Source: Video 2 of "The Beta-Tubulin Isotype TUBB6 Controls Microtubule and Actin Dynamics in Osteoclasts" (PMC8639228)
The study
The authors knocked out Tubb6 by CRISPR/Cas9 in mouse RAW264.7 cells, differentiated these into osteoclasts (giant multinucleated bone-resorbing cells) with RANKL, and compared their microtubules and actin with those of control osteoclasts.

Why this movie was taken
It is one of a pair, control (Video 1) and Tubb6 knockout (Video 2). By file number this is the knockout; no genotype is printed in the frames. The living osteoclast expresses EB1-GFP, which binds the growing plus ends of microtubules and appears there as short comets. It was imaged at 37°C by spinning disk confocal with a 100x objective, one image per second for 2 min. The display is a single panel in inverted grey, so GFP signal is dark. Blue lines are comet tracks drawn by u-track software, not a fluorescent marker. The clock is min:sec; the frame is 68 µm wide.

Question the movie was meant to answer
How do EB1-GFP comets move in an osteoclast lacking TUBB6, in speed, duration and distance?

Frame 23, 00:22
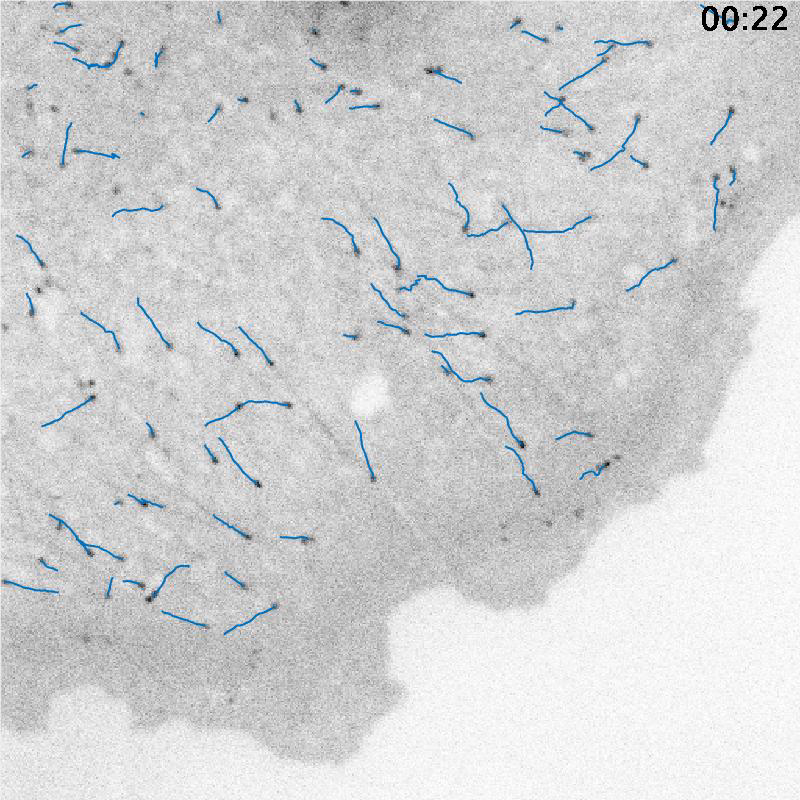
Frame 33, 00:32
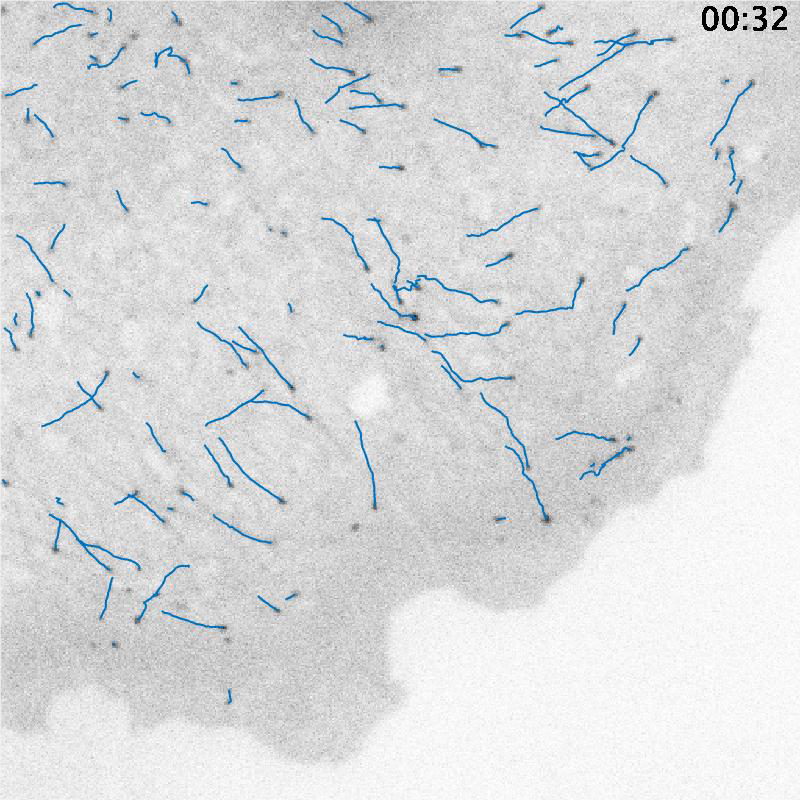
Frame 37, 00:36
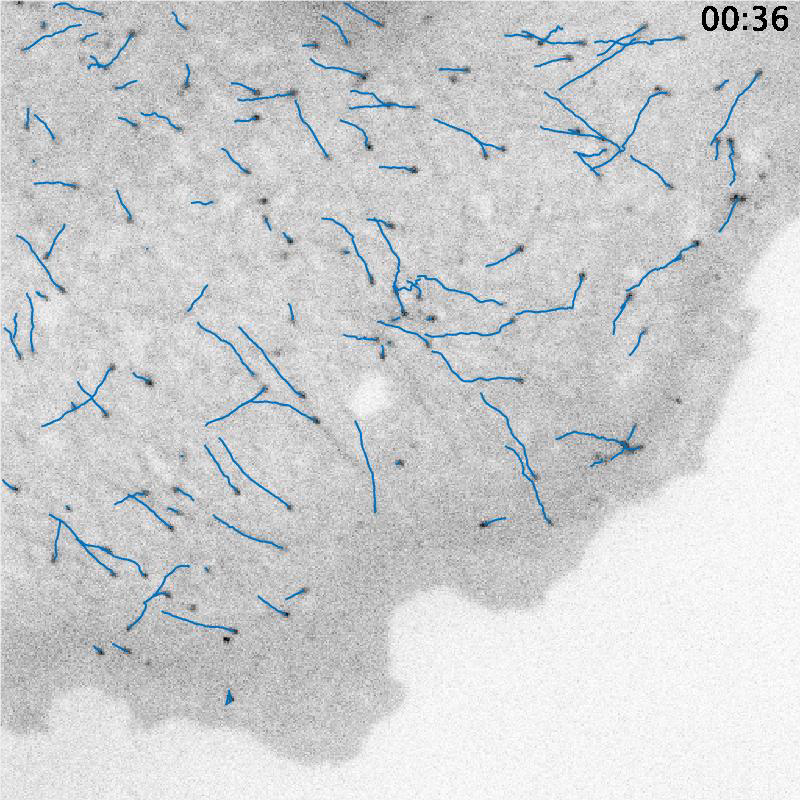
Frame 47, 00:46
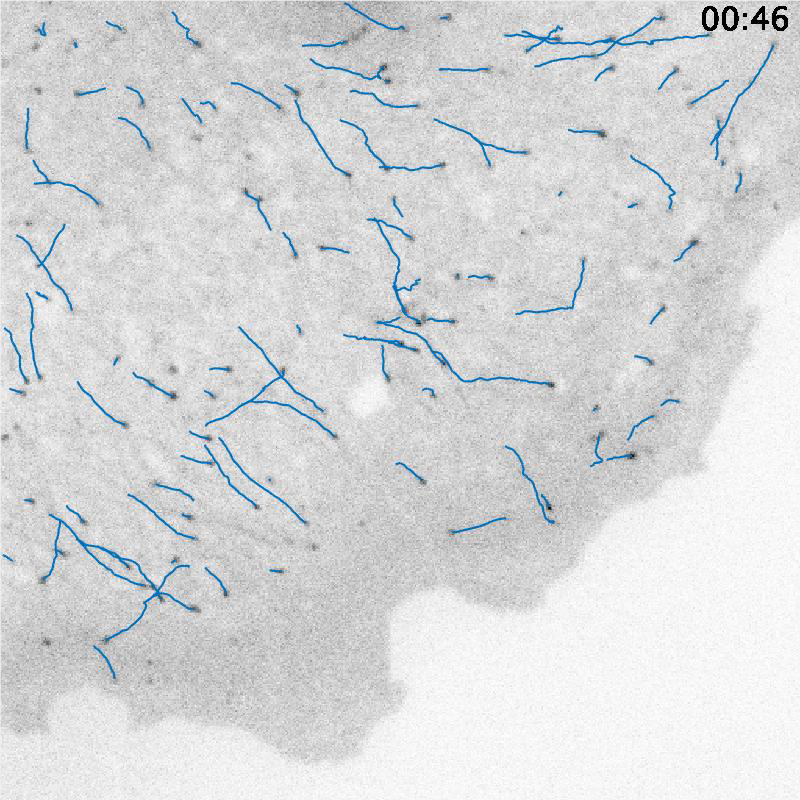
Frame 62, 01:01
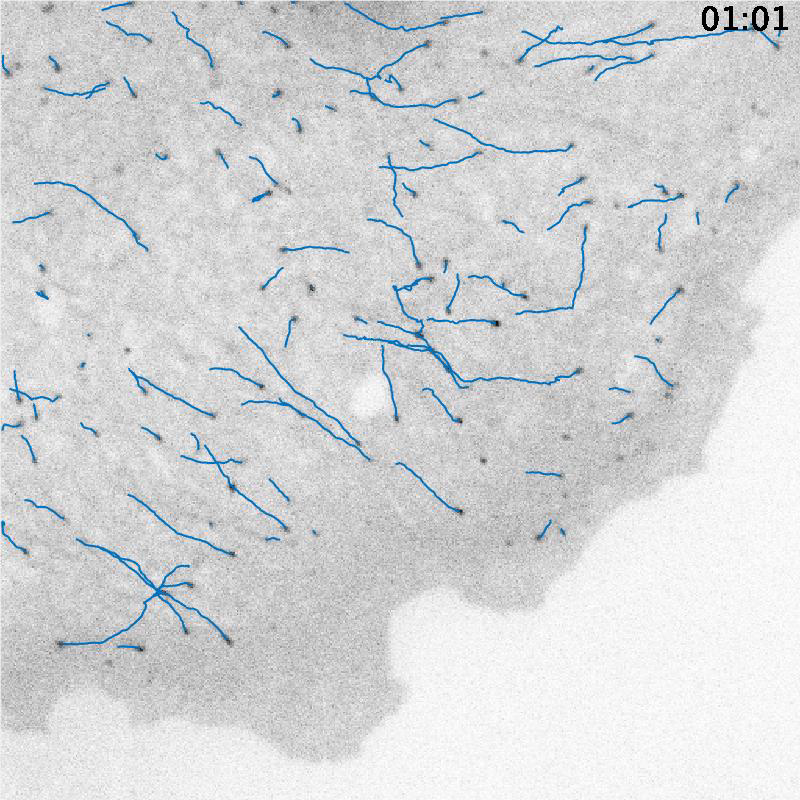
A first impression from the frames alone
A stalled plus end keeps its EB1 comet for many seconds. The leader slows at about 00:36 and then stays almost still, yet an EB1-GFP spot is still visible there at 00:44-00:47 and is lost only around 00:51. Near the end of the movie, another stalled end close to this margin fades and then shows its spot again. EB1 normally leaves within seconds once tubulin addition stops, because the cap matures. A comet that outlasts growth could mean very slow or stop-and-go growth, a cap stabilised by cortical factors such as CLASP or ACF7, slower lattice maturation, or a second tip arriving at the same spot. If common in the knockout, it would lengthen measured durations without adding distance, which bears directly on the movie's question.

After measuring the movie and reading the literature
Stalled microtubule tip dims, then grows again
One microtubule tip near the edge of a bone-resorbing cell seemed to keep its growth marker while stalled, but on measurement the marker weakened in both of its pauses, strengthened as it crept forward, and the tip then grew on, which is most likely ordinary stop-and-go growth.

What cannot be settled comes first. Without a tubulin label, nobody can say from this movie whether the tip is static or flickers between growth and shrinkage; no CLASP or ACF7 is marked; and there is one cell per genotype. The claim below concerns one microtubule end with two pauses.

EB1 marks growing microtubule ends and should fade within seconds when growth stops. The first reader saw an end stop near the lower-right margin at about 00:36, yet keep its spot until about 00:51. The slowing is real: after 0.22 µm/s growth the tip makes no net progress in frames 35-39, about 3.3 µm from the edge. But it then creeps 0.5 µm, nearly stops again in frames 43-47, and finally runs 0.8 µm outward at 0.27 µm/s. The spot does not disappear at 00:51; it moves on.

Its brightness follows the motion: 2.6 in growth, 1.35 in the first pause, 2.2 creeping, 1.1 in the second pause, 2.5 as it moves off. A fixed region ahead of the drawn line rises and falls likewise. In the second pause the spot is barely above line residue. A second comet arrives late, but two separate spots are resolved at frames 49-50 and two leave by frame 55; mixing at 51-54 remains possible.

Tests that weaken this: 19 of 70 steadily moving comets show a comparable 4 s dip, two growth frames of this tip are equally dim, and the drawn line hides roughly half of the spot. Across the knockout cell, 16 of 20 stalls are dimmer than the same comet's earlier growth (median 0.67, against 0.94 in moving comets, p = 0.004), but only 8 fall to 0.6 or less and 4 do not dim. In the control the drop is not significant (0.89 vs 0.96, 16 stalls, p = 0.20). Only 3 of 20 knockout and 4 of 16 control stalls were seen to resume. So dimming is common in the knockout, not universal, and restarting is shown for few ends.

The second example, frames 109-118, is not supported as a spot that fades and returns.

Stalls are uncommon in both cells: 20 of 572 and 15 of 803 tracks (p = 0.08). The paper reports speed, lifetime, length and shorter knockout caps, but stalls were not found in the parts read. Stronger dimming and shorter caps in the knockout both speak against slow cap maturation. Alternating growth at the cortex is known from myoblasts, weak EB at pausing ends from CLASP work in vitro. Ordinary stop-and-go growth is the likely account, at about 70%.

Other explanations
1. Second tip at the same spot. A second comet does arrive (f43-51), but at f49-50 two spots about 1 µm apart are resolved, and two leave separately by f55. It cannot explain f36-42. As the sole cause about 10%; mixing or identity swap at f51-54 about 20%, in which case the resumption would be less secure.
2. Comet really outlasting growth through a cortical stabiliser (CLASP/ACF7). Some stalled ends do keep brightness (4 of 20 knockout, 3 of 16 control), and f36-39 keeps a spot modestly above line residue. Untested; it could also be the cause of the stop-and-go. About 10% as a distinct explanation.
3. Slower lattice maturation in the knockout. Against: stalled knockout comets dim at least as much as control ones (0.67 vs 0.89), contrast falls from 2.6 to 1.3 between f35 and f36, and the paper finds shorter EB1 caps in the knockout. About 3%.
4. Display and overlay artefact. Contributes to f45-47 and to the f109-118 case; as an explanation of the whole episode about 7%.

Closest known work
Nearest: PMC1971230 (passages opened), Straube and Merdes: in control myoblasts most microtubules reaching the cortex stop and enter a captured state of very short alternating growth and shrinkage. Same: stop-and-go near the margin. Different: GFP-tubulin, myoblasts, no EB1 signal measured in the stall. What is left as new: one osteoclast example with its EB1 brightness.
PMC6035287 (passages opened): CLASP2 TOG2-S pauses of up to about 60 s in vitro with some weak EB3ΔTail at tips. Same: residual weak EB at a pausing end.
PMC5383399 (passages opened): KIF21B pauses or very slow growth in vitro, recognised by loss of EB3. Agrees with dimming; differs in residual spot.
PMC8606533 (passages opened): EB3 comet length in cells follows preceding growth speed, decoration time about 2 s. Same rule; not about stalls.
PMC4829430 (abstract only): EB cap length and stability in vitro.

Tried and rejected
Raw brightness (per-frame contrast changes). First nearest-maximum tracker (jumped to the neighbour or line residue at f45-47), replaced by masked fits. Masked kymograph: shows the stop and later advance, but with line residue at 5-6 µm. A general rule that stalled comets halve: not met (8 of 20 knockout and 2 of 16 control stalls at 0.6 or less). A dip as proof of a pause: rejected, 19 of 70 moving comets dip. Edge enrichment: median 0.06 µm/s within 3 µm of the edge on only 49 points, flat at about 0.20 beyond; 5 of 20 knockout stalls lie within 6 µm of the edge, too few. Bleaching: cytoplasm and outside levels are stable when sampled every 30 frames, but per-frame display scaling would hide it.

